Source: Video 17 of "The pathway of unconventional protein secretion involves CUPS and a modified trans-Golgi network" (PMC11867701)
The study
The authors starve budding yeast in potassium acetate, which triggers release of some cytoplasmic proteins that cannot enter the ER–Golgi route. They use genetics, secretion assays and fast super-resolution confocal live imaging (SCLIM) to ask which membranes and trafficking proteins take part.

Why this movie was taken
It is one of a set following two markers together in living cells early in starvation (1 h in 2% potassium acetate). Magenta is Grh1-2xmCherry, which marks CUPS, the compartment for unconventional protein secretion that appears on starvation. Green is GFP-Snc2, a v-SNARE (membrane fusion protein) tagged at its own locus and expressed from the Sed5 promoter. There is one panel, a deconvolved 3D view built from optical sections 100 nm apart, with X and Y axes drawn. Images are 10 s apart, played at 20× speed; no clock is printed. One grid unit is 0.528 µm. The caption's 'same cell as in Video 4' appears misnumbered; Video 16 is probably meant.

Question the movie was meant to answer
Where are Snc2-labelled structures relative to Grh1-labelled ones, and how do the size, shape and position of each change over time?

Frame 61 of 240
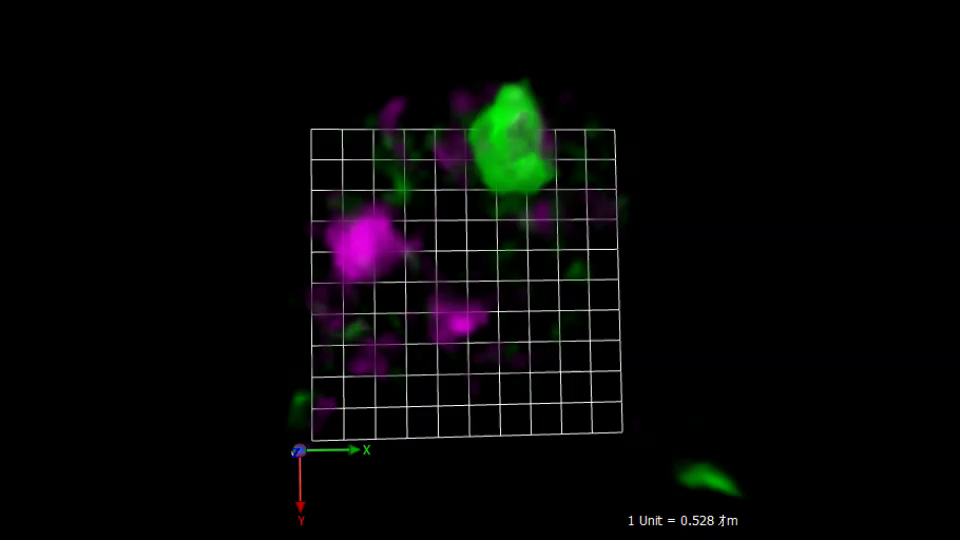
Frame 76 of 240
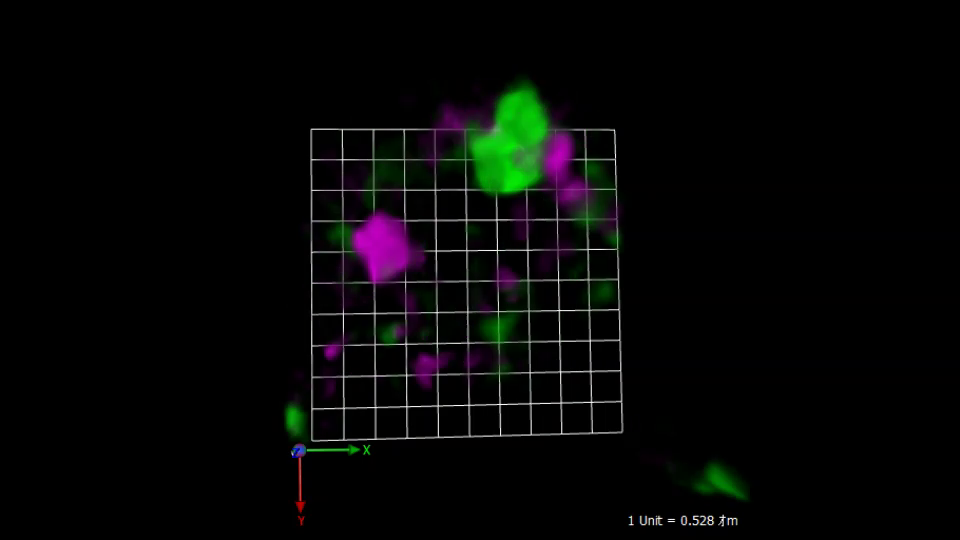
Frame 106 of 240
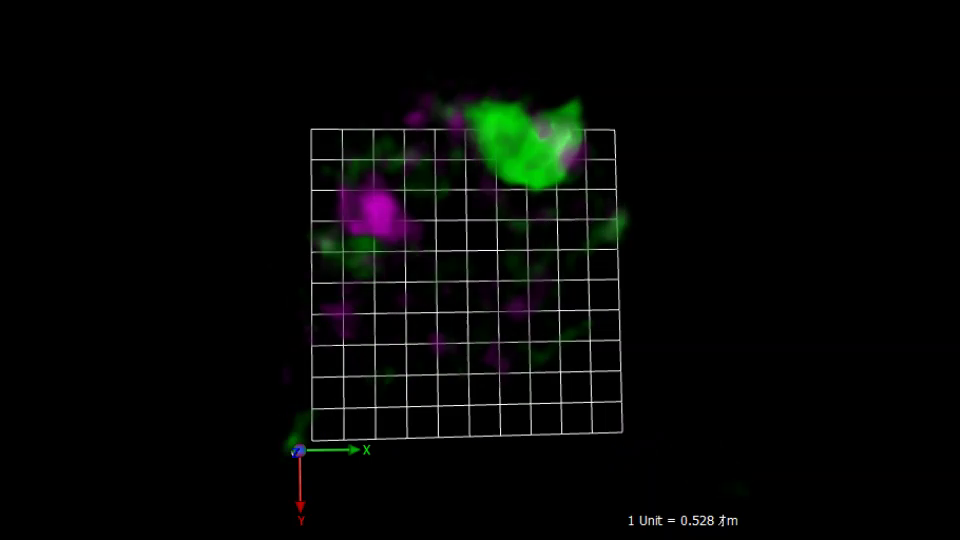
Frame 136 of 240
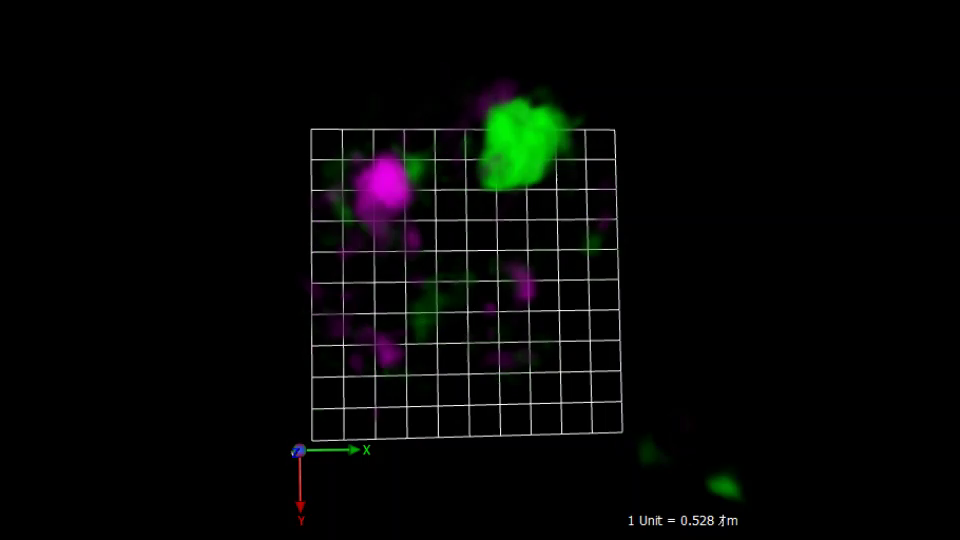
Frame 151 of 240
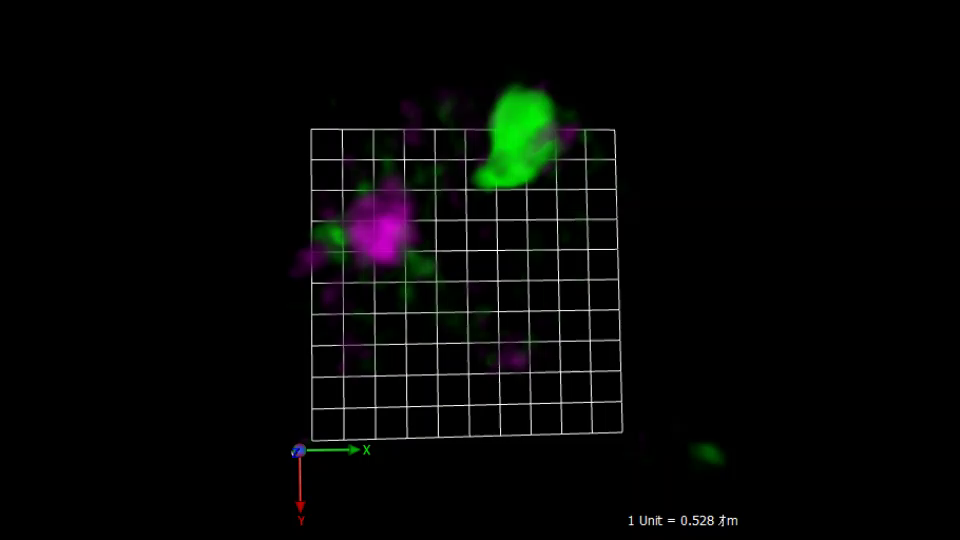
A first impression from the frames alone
Grh1 signal rises and falls in opposite senses at the CUPS and the Snc2 compartment, like a round trip. Shown: at 50 s the CUPS has lost close to a third of its Grh1 while a bright Grh1 element appears against the flank of the Snc2 compartment. At 60-70 s Grh1 lies in the Snc2 compartment's pocket and cleft and the flank element is gone. By 90 s Grh1 there has fallen about fourfold and the CUPS has gained about a third, with the cell total level over that second half. Inference: a quantum of Grh1 membrane may leave the CUPS, visit Snc2 membranes and return within about 40 s. No carrier is seen in transit. Depth shifts, or hiding behind dense Snc2, could mimic one or both legs.

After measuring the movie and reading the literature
Grh1 round trip to Snc2 compartment not shown
In one starving yeast cell the Grh1 signal dims at one compartment while it brightens at another and then reverses, once in 160 s, but the pattern is no stronger than shuffled data often give, the first compartment later dims more without a partner, and nothing is seen travelling, so a round trip is not shown.

The first reader saw Grh1 fall at the CUPS while it rose at the large Snc2 compartment, then the reverse, and proposed a round trip within about 40 s. The deciding tests (summed raw stacks, faster imaging, photoconversion) cannot be run on this movie, so the idea is unproved, not refuted.

The see-saw is there in the rendered pixels, once, in one cell. From 40 to 90 s the CUPS reads 714, 523, 492, 429, 513, 557 and the Snc2 region 191, 199, 329, 274, 174, 94. The CUPS dip survives every mask tried. The Snc2-side change does not keep its size: with the flank element included the rise is 1.3-fold and the fall 2.4-fold, not fourfold.

Several results speak for exchange. Raw, the outbound leg does not balance (CUPS -285, Snc2 +83, cell -588), but with the fitted 6.5% fading per image the two regions roughly balance on both legs. The window correlation is -0.82, and from 130 to 140 s there is a second reciprocal step. This CUPS is less steady than the main Grh1 bodies in v16, v13 and v14 (24% against 5-7%).

More speaks against it. Shuffled data give a window as striking in 15% of trials, and the anticorrelation over the whole movie is weak (r = -0.39, p = 0.13). From 100 to 120 s the CUPS falls 63% while the Snc2 region also falls. Of four CUPS falls above 25%, the Snc2 region rose in only two, once by 8 units. A bright free Grh1 body present at 40 s is gone when the flank element appears, and is as good a source as the CUPS. Nothing is seen in transit. Neither same-marker movie shows a reciprocal pair (0 of 2), though v5 is a loose test.

The rendering matters too. Visible magenta is lowest where green is densest and is seen mainly when a pocket or cleft faces the viewer. It tracks openness of the body (rho 0.67), but not significantly after detrending. Real exclusion of Grh1 from dense Snc2 membrane could look the same.

The paper already reports transient Grh1-Snc2 colocalisation in about 13% of cells, and fusion and fragmentation of early Grh1 bodies. Fig. S4 B shows only this movie's first image. The two other papers opened report no such trip in the passages read. What survives is a transient Grh1 encounter with the Snc2 compartment, of a kind already described; the cause of the see-saw is untested.

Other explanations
Display hiding or depth change alone makes both legs (about 15%). For: Grh1 is seen mainly when a pocket or cleft faces the viewer at 60-70 s, and the body looks closed at 80-90 s. Against: little green lies over the CUPS, so its dip needs depth or focus change; the flank element at 50 s lies largely outside the green.
Real Grh1 transfer CUPS to Snc2 compartment and back (about 8%). For: order of events and rough fade-corrected balance. Against: the raw outbound leg does not balance, shuffles match it in 15%, a larger CUPS dip has no Snc2-side gain, another Grh1 body competes as source, and no carrier is seen.
One-way movement of Grh1 from the Snc2 region to the CUPS at 70-90 s (about 7%). For: raw -180 and +128, cell total level. Against: a Grh1 body also appears elsewhere at 80 s (72 units at (500, 356)), and no object is seen crossing.

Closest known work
Nearest, opened: PMC11867701 (source). Same markers and condition, transient Grh1-Snc2 colocalisation and contacts; it reports no reciprocal Grh1 intensity change. What is left as new is one uncorroborated see-saw in one cell. PMC4868542 (opened, passages): Snf7 and Grh1 compartments mostly separate but periodically contact or coalesce in starvation; different partner, no Grh1 flux in the passages read. PMC10950332 (opened, passages): SCLIM of Grh1 puncta changing into Mnn9 compartments; different process. PMC6504898 and PMC3397496 (search abstracts only, not opened): cargo within Golgi cisternae, and the kiss-and-run model; general ideas, not this case.

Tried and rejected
Flux imbalance as an argument against transfer: kept for raw values only, because fading correction largely removes it. Repeated or spliced frames: 16 clean image changes, none seen repeated. CUPS magenta is not clipped, maximum 186-236. Mask choice: four thresholds and four radii for CUPS, four margins for Snc2, which change the size of the Snc2-side change. v16 contact body drops 199 to 62 then 324 while the main CUPS is 484, 442, 435, but it may have left the fixed disc, so it is not used as proof of hiding. Grh1 bodies in v5 could not be followed with confidence. Other-movie Grh1 pair correlations are all weakly negative (-0.05 to -0.31), which slightly favours reciprocity, but most are pairs of Grh1 bodies in the Drs2 strain and significance was not computed.

